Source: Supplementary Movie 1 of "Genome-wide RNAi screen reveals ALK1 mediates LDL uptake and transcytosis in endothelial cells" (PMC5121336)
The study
The authors used a genome-wide RNAi screen to look for genes involved in LDL uptake by endothelial cells, then tested one of the candidates, the receptor ALK1 (gene ACVRL1), in uptake of LDL and its transport across the cell.

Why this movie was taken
It is the control condition (control siRNA), to be compared with cells given ACVRL1 siRNA. Confluent primary human coronary artery endothelial cells, treated with PCSK9 to remove the LDL receptor from the surface, were given DiI-LDL (red; LDL labelled with a fluorescent lipid dye) on their apical side for 10 min in the cold, rinsed, and warmed to 37 °C for 2 min before filming. TIRF microscopy (561 nm, 150x objective) lights only about the lowest 110 nm of the cell, next to the basal membrane on the coverslip. Only the red channel is shown, in one panel. 150 images at 6.67 per second, about 0.15 s apart, about 22 s in all. Scale bar 3 µm.

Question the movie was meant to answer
In control cells, what does DiI-LDL signal do over time in the thin layer next to the basal membrane?

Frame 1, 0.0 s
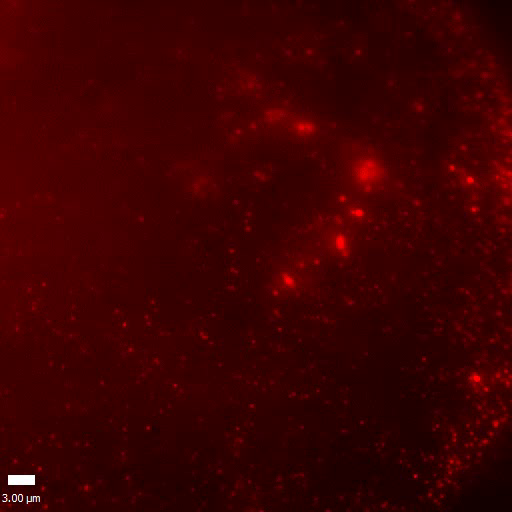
Endothelial cells line the artery and control how much LDL crosses into its wall. In transcytosis, LDL binds the apical membrane, is taken up into vesicles, crosses the thin cell and is released when those vesicles fuse with the basal membrane. PCSK9 has stripped the LDL receptor from these coronary cells, which should reduce the receptor-driven route to lysosomes and leave other carriers, with ALK1 as the candidate. The cold pulse let DiI-LDL bind while endocytosis was largely blocked, and warming restarted traffic. Here, with ALK1 intact, the test is whether LDL vesicles reach the basal membrane, dock and disappear by fusion.

About two minutes after warming, DiI-LDL is already present in the basal layer as many separate, near diffraction-limited puncta, consistent with small vesicles carrying LDL. They are unevenly distributed, with a dense population along one margin of the field. A few larger, brighter bodies form a loose arc among them; these are probably clustered vesicles or endosomes, and the hazy ones may lie partly above the TIRF layer. One frame cannot separate docked vesicles from passing ones, or from LDL already released or stuck to the coverslip. Signal brightness also depends on depth and uneven illumination, so it is not simply cargo load.

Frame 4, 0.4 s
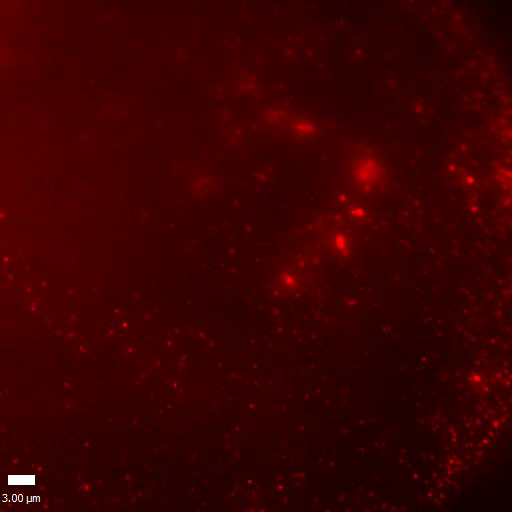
The cells hold two LDL populations near the basal membrane: one that is held in place and one that turns over quickly. The larger DiI-LDL bodies in the arc, and several bright puncta toward the densely populated margin, keep their positions for 0.4 s. A freely diffusing small vesicle would probably move several tenths of a micrometre in that time, so these are probably tethered, confined by cortical actin, or simply too large to move fast. LDL stuck to the coverslip would look the same.

Among the fainter puncta, some change. A spot at the edge opposite the dense margin brightens over successive frames and is still there at the end, consistent with a vesicle descending into the TIRF layer or arriving sideways, while a few small spots elsewhere fade. None shows a brightening and outward spread that would identify fusion, so a fade could equally be a vesicle moving upward; the faintest spots are also near the noise and compression limit.

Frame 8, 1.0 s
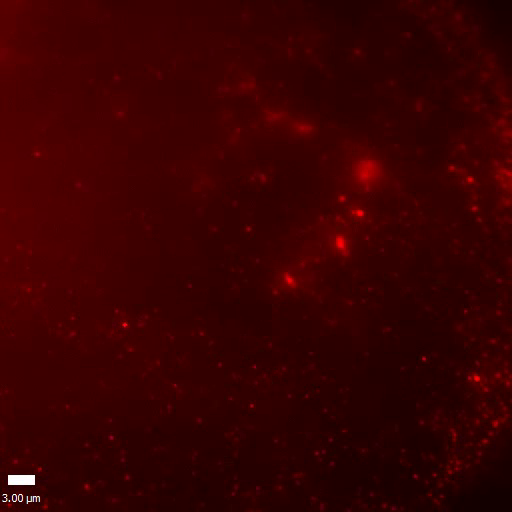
The small-vesicle pool keeps exchanging with the basal layer while the tethered pool stays put. The compact DiI-LDL bodies in the arc and the bright puncta near the dense margin hold position for another 0.6 s, which supports confinement or sticking. Around them, small carriers come and go: puncta near the edge opposite the dense margin, including those bright at 0.4 s, are gone or barely detectable by 1.0 s, while a new one appears further into that sparse region at about 0.7 s and persists. Visits lasting only fractions of a second suggest vesicles sampling the membrane without stably docking.

Several faint puncta beside the arc dim gradually in place, without a flash or spreading halo. That fits upward drift or bleaching better than sudden release, though a fast fusion could fall between frames. The hazier arc bodies also dim, while some compact puncta barely change, so bleaching alone probably does not explain it; slight upward movement may contribute.

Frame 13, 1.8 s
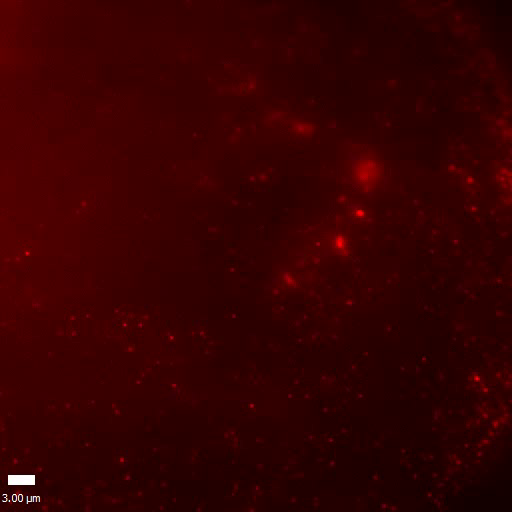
Small LDL carriers keep turning over at the basal membrane, but losses already outrun arrivals: by 1.8 s only about half of the initial DiI-LDL puncta are still detectable, while the arc stays in place. Many visits last only a few tenths of a second. The isolated punctum in the sparse region, which appeared at 0.7 s, is lost within one frame at 1.5 s. A pair near that edge appears at 1.3 s and is gone by 1.8 s, when another spot lights up about 4 µm away; that is probably a different carrier, since such a jump in 0.15 s would be very fast for vesicle transport.

The abrupt loss at 1.5 s suits fusion or detachment better than gradual bleaching, but no spreading halo proves release. Freed LDL particles could disperse beneath the cell within one frame interval, so a missing halo does not exclude fusion. A small lobe touching one compact arc body also weakens between 1.6 and 1.8 s while its bright neighbour stays, but the compressed file redraws the whole picture at 1.8 s, so that step cannot be read as cargo loss. The arc's far-end body dims gradually, more like bleaching or slight lifting.

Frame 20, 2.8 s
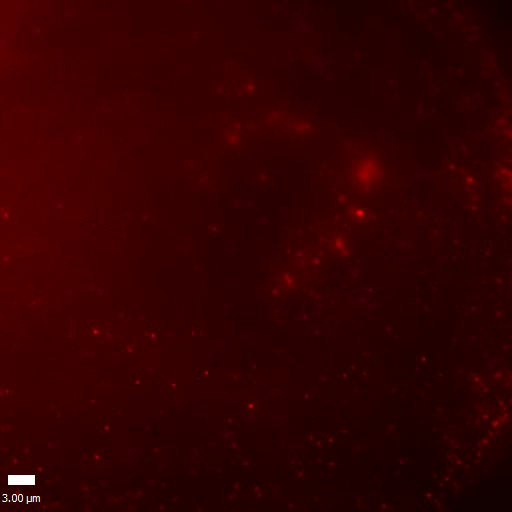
The basal layer goes on losing small LDL carriers faster than it gains them: detectable DiI-LDL puncta fall by about another third over this second. The loose group of small puncta on the sparse side, still clear at 1.9 s, has mostly vanished by 2.4 s, and faint puncta thin out elsewhere. Release of a pre-loaded pool could do this, but so could retreat from the TIRF layer or bleaching of weak spots; no spreading flash marks fusion.

One small carrier behaves differently: it appears beside that group at 1.9 s and stays in place through 2.8 s, longer than most visits. That makes it a candidate for docking, though it could be stuck.

The large bodies are not fixed in brightness. One compact arc body loses more than half of its signal between 1.8 and 2.8 s, while two other compact bodies lose only about a fifth to a third, so local lifting or partial cargo loss is more likely than uniform bleaching. Its brightest neighbour seems steady, but is too close to the display ceiling to compare. At the inner side of the arc's far end, a faint body strengthens from about 2.2 s and persists, probably an endosome or cluster sinking toward the membrane.

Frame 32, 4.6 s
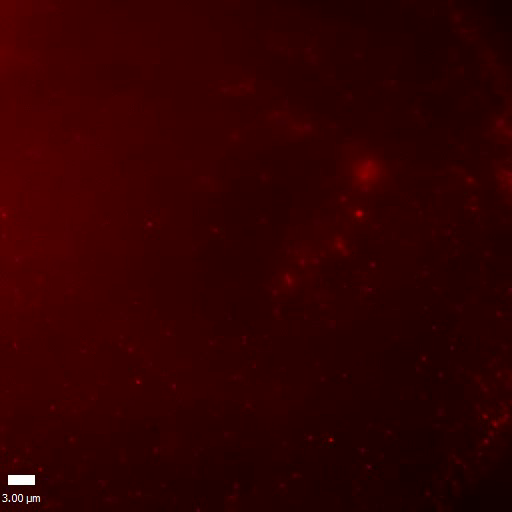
The basal pool keeps running down while a few carriers settle at the membrane. Several small DiI-LDL puncta that were bright at 2.8 s on the sparse side and below the arc disappear, mostly between about 3.4 and 4.0 s, and the dense margin also thins. The losses could be vesicles fusing or leaving one by one, but no spreading halo separates release from retreat, and the compressed picture is fully redrawn at 3.6 s, which can make losses look sharper. Bleaching must add to the decline, although two neighbours in the same sparse region persist throughout, so it is unlikely to be the whole cause.

Near the lower edge, a carrier that had been held faintly at one place nearly triples in brightness within one frame at 3.1 s, stays there for over a second and starts to drop at 4.6 s. A step this abrupt fits a second carrier arriving at the same site, or the tethered one moving closer to the membrane. A new punctum also appears beside the arc by 4.3 s.

At the arc's far end, two bodies brighten until about 3.0 s, then lose most of their compact signal by 3.7 s, leaving haze. Rise followed by loss points to a change of depth or cargo loss rather than bleaching, and because the brightest arc bodies stay, a focus shift is less likely.

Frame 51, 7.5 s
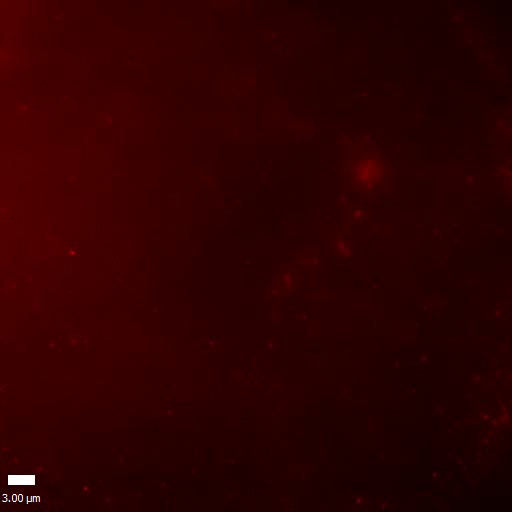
Small LDL carriers continue to leave the basal layer faster than new ones replace them, including some that had been held in place; about a ninth of the initial number of puncta is detectable at 7.5 s. The bright DiI-LDL punctum near the lower edge, suggested earlier as a docking candidate, is lost by 5.0 s. A sparse-side punctum held in one place since 1.8 s disappears within one frame at 6.9 s. Five seconds of immobility followed by abrupt loss fits docking and then fusion, but undocking or single-step bleaching of a weakly labelled particle would look similar, and no spreading halo is seen.

Supply has not stopped. At the dense margin, a site that was bright at the start and nearly dark at 4.7 s brightens again to more than half of its first level by about 6 s, then fades by 7.0 s; bleaching cannot cause such recovery, so a carrier has returned there or another has come to the same site. A carrier beside the arc fluctuates, strengthens at 5.7 s and is gone by 6.0 s, and a bright one flashes up on the sparse side at 7.5 s.

The arc bodies stay put, yet even the brightest compact one dims gradually, and the haze at the far end nearly vanishes. This shared decline suggests that bleaching contributes substantially, so falling signal alone cannot measure LDL release.

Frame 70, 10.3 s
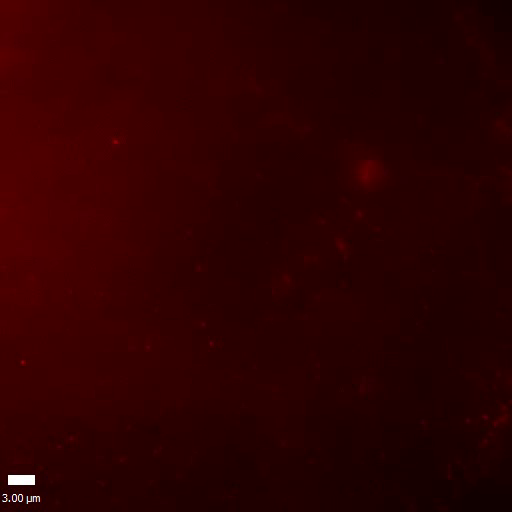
The basal layer still receives new LDL carriers, but most stay briefly and the total keeps falling. The DiI-LDL punctum on the sparse side at 7.5 s lasts a single frame, so it did not dock. Another appears there by about 9.2 s and holds its position to 10.3 s, when a further one arrives. Between the arc and the sparse side, one punctum stays in place throughout, and a close neighbour detected by 8.4 s is still there at the end; both are docking candidates, though sticking remains possible.

A different kind of LDL body crosses the layer near the dense margin at 8.7–9.0 s. It is diffuse, about 1.5 µm across against 0.3–0.4 µm for the puncta, and it shifts by about 2 µm between frames. That is too fast for a tethered vesicle, so it is probably a loose LDL clump or a large body moving freely, rather than a fusion cloud expanding from a docked spot.

Within the arc, a faint pair beside the compact bodies brightens into several spots by 8.8–9.0 s, then fades to haze by 9.9 s. Carriers releasing cargo would fit, but so would a cluster dipping toward the membrane and lifting away. The adjacent two-lobed body shifts brightness between its lobes without travelling, suggesting rearrangement of a tethered cluster. The broader dimming still fits bleaching, so these losses do not prove fusion.

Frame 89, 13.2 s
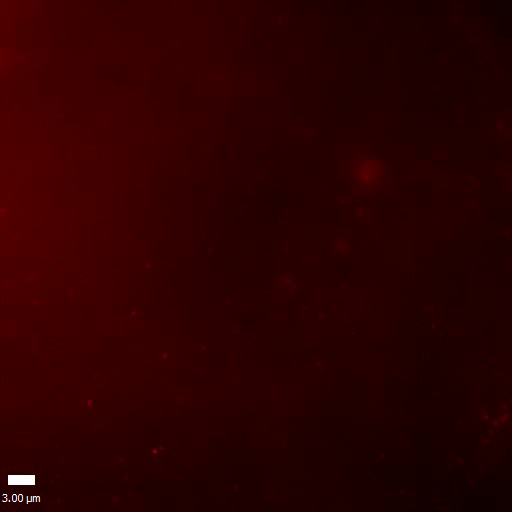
Carriers still reach the basal membrane and some are held there, but the cell keeps losing others. The clearest visit is on the sparse side: a bright DiI-LDL punctum appears within one frame at 11.1 s, stays in place for about a second and is gone by 12.3 s, without a spreading halo. Arrival, a still pause and abrupt loss are what docking and fusion would give. Both docking candidates between the arc and the sparse side also go. One fades by about 11.4 s; its longer-held neighbour is lost at 12.2 s, in the same frame as a third punctum about 1 µm away and as the bright one dims. Losses this closely timed may share a cause, such as a small change in depth or compression, so they are weak evidence for separate fusions.

A further warning comes from the sparse side: a punctum present at 10.3 s is lost by 10.7 s, back in the same place at 11.1–11.2 s, and gone again by 11.4 s. A tethered carrier bobbing in depth would do this, as would a second one visiting the same site.

Near the lower edge, two puncta about 0.9 µm apart are held from 11.2 to 13.2 s while their relative brightness changes, probably tethered carriers shifting in depth. One sparse-side punctum persists from 11.7 s. One compact arc body brightens around 11.2–11.7 s, then dims, which bleaching alone cannot explain.

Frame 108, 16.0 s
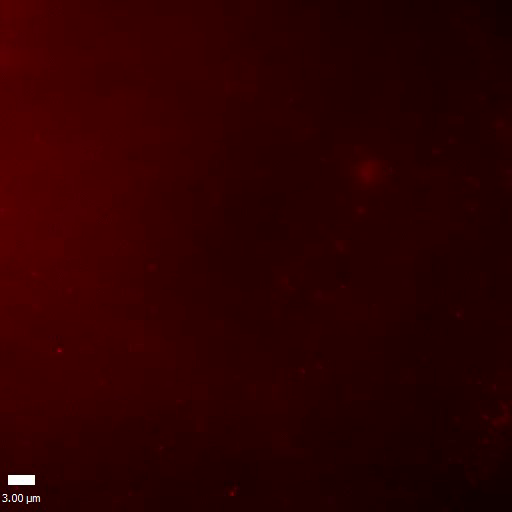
The cell almost empties the sparse side of the basal layer and then resupplies it, so carrier delivery is still active this late. Of the DiI-LDL puncta there at 13.2 s, most are lost or sharply dimmed by 13.6 s, including the tethered pair near the lower edge, which leaves only a faint trace. Two hold position to 13.6 s, one brightening, and both are gone by 14.1 s. Loss just after brightening in place fits descent then fusion, but no spreading halo appears.

Three faint puncta there, lying about 8 to 16 µm apart, appear together at 15.1–15.3 s, hold position and disappear together at 15.9–16.0 s. Bleaching cannot cause the rise, but independent vesicles should not keep the same time across such distances. A shared cause, such as a slight dip and lift of the basal cytoplasm or focus, or the way the file stores faint changes, is more likely than three separate fusions. Other carriers are present by 16.0 s, one on the sparse side and one at the lower edge, so the decline reflects loss outpacing supply, not a halt in supply. The dense margin and the main arc bodies stay put, which makes a large focus shift unlikely.

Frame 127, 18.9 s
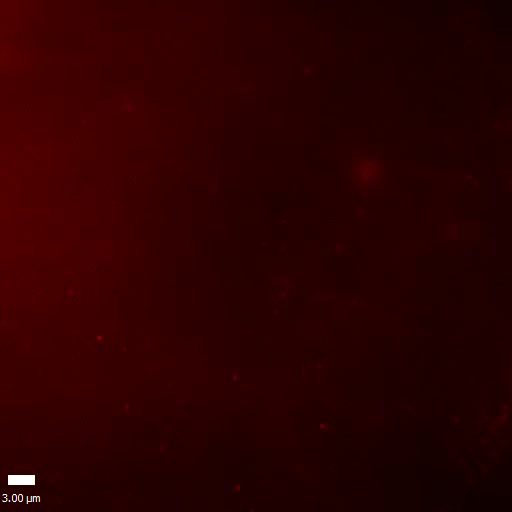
The cell still delivers LDL carriers to its basal membrane, and the few that stay show how varied their visits are. On the sparse side, the DiI-LDL punctum bright at 16.0 s is gone by 16.2 s. Another appears at full brightness at 16.9 s, holds its position while dimming slightly to 18.0 s, and is lost within one frame at 18.1–18.2 s. A pause of just over a second followed by abrupt loss fits docking then fusion, but undocking or single-step bleaching would look alike; no halo spreads from it. A different carrier, about 5 µm away, brightens in place from 18.4 to 18.9 s, consistent with descent.

Near the lower edge, one site flickers throughout without travelling. It is the site that held one of the tethered pair several seconds earlier, so this place has kept or repeatedly received LDL; a tethered carrier bobbing in depth and repeat visits both fit.

Several puncta are newly detectable at 18.9 s on the sparse side and below the arc, so supply persists. A faint diffuse patch about 1.5 µm wide also flashes up near the dense margin, unlike a docked vesicle. Meanwhile the dense margin thins and the compact arc bodies fade to traces; only the large hazy body remains obvious. Bleaching probably contributes, alongside carrier loss.

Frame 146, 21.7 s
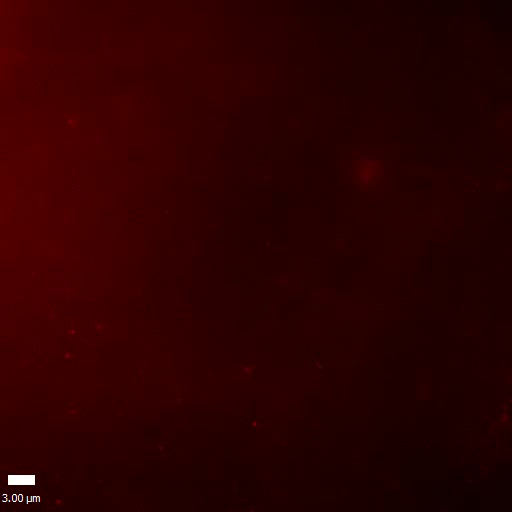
The cell is still delivering LDL to its basal membrane at the end of the movie, against a much-reduced DiI-LDL background. One punctum between the arc and the sparse side brightens from 18.9 to 19.3 s, dims by 19.8 s and is gone by 20.4 s without travelling. That fits descent and then release, but also a dip and retreat. A bright neighbour vanishes by 19.3 s. Another carrier strengthens in place from 20.8 to 21.7 s, probably descending, and one that arrives below the arc at 21.0 s is still held at 21.7 s.

On the sparse side, a diffuse LDL patch about 1.5–2 µm wide flares at 20.9 s, is brightest at 21.0 s, shifts by more than 1 µm and is gone by 21.3 s. No compact punctum was held at its centre beforehand, and it moves, so a freely moving clump or large body fits better than a fusion cloud, though release cannot be excluded.

The flickering site near the lower edge keeps its position throughout and remains a docking candidate. The compact arc bodies and dense margin are now mostly traces. Over 22 s, the control cells show repeated arrival, pausing and loss at the basal membrane, consistent with transcytosis. No held punctum is seen to spread into a halo as it goes, and bleaching is under way, so these losses cannot be counted as release, and ALK1's role needs the knockdown comparison.

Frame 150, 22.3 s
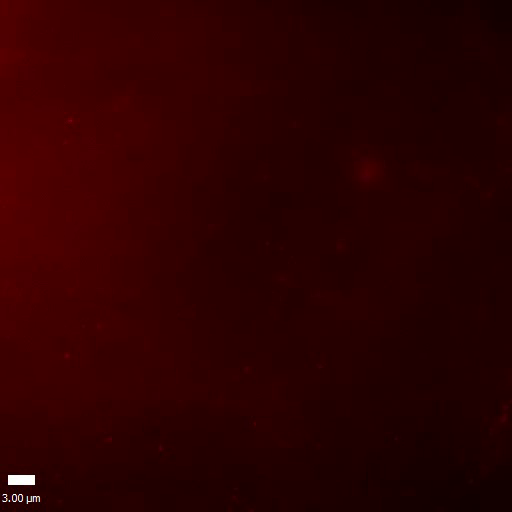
In its last half second on film, the cell still brings DiI-LDL carriers to the basal membrane and loses others, and one site shows again that a missing punctum need not mean released LDL. One punctum below the arc is lost by 21.9 s but faintly back in place at 22.2 s. A tethered carrier bobbing in depth would probably do this, although compression may hide weak signal. Another, high on the sparse side, stays in place throughout, dimming by roughly a third to 22.2 s and recovering at 22.3 s, so it is held near the membrane at slightly changing depth.

Other visits are truly brief here: one carrier near the lower edge brightens by 22.0 s and is gone by 22.3 s. A sparse-side neighbour lost by 21.9 s does not return, while the one below it stays put throughout, remaining a docking candidate.

No spreading halo appears, so fusion remains an inference. The large hazy body persists, which argues against a focus change. Control cells therefore end with LDL traffic continuing at low density.

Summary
Endothelial cells can carry LDL across themselves: vesicles form at the apical membrane, cross the thin cell, and dock and fuse at the basal membrane. Here PCSK9 removed surface LDL receptor, so other carriers, probably including ALK1 and SR-B1 [PMC11358031], handled the bound DiI-LDL. At 0.0 s, about two minutes after warming, several hundred small LDL puncta were already near the basal membrane, densest along one margin, with larger bodies in an arc. Losses exceeded arrivals from the start: about half of the puncta remained detectable at 1.8 s, a ninth at 7.5 s and about 3% at 21.7 s. Small carriers came and went, many within tenths of a second, while the larger bodies stayed put and dimmed. Some carriers paused before disappearing, for about 5 s (1.8–6.9 s) or about 1 s (11.1–12.2 s and 16.9–18.1 s). New carriers still arrived at 9.2, 11.1, 16.9 and 21.0 s. A few diffuse bodies about 1.5 µm wide also flashed by (8.7–9.0 s and 20.9–21.2 s). By 22.3 s, sparse traffic continued and the large hazy body persisted, dimmer. Bleaching contributed to the decline.

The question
Partly answered. In control cells, basal DiI-LDL appears as discrete puncta that arrive, sometimes pause and then vanish, while the signal in puncta falls strongly (compare 0.0, 1.8, 7.5, 16.0 and 22.3 s). The best candidates for docking and exocytosis appear, stay still and vanish within a frame or two, as at 11.1–12.2 s and 16.9–18.2 s. A closely related TIRF assay scores fusion in this way, as confined movement followed by a sharp drop in signal, without needing a halo [PMC5670330]. Release itself is not shown: no held punctum spread into a halo, and undocking, retreat from the TIRF layer or bleaching could also remove puncta. Loss need not mean fusion, because some sites dimmed and returned (10.3–11.2 s), and some puncta far apart came and went together (15.1–16.0 s). The ACVRL1 siRNA movie shows nearly the same fractional decline (9% of puncta left at 7.5 s, against 11% here), so the decline cannot be read as ALK1-driven release. It starts with about 40% fewer puncta and gains about half as many later ones, the direction expected if ALK1 supplies the carriers, but one field per condition cannot establish this.

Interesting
First, LDL returns to the same sites. After about 6 s, roughly one arrival in ten appears within 0.3 µm of a site that had gone dark, six to seven times more often than expected for positions displaced by chance. One site near the lower edge is used on and off from 8.9 s to the end. This could mean preferred delivery sites, which dual-pulse LDL experiments also suggest [PMC12510203], or tethered or stuck carriers that bob or blink. Confidence is moderate for the reuse, low for its cause; the ACVRL1 siRNA cells show a similar fraction. Multi-angle TIRF with a membrane or exocyst marker would test it.

Second, puncta start densest along one margin. The margin is probably not a special delivery zone: it loses puncta in step with the rest, and the ACVRL1 siRNA movie is densest on the same side of the field, with the same dark corners. Illumination or field position may therefore contribute. Confidence in a biological cause is low. Junction labelling, cell-free controls and rotating the sample would help.

Third, the arc bodies dim unequally (1.8–2.8 s), and one later rebrightens (11.2–11.7 s), while the large hazy body outlasts them. They may be endosomes or Golgi-linked stores, since LDL awaiting transcytosis can accumulate in the trans-Golgi network of such cells [PMC12510203], or clusters changing depth. Confidence is moderate that bleaching alone is insufficient. EEA1, Rab11, LAMP1 or TGN46 co-imaging, with varied laser exposure, would test this.

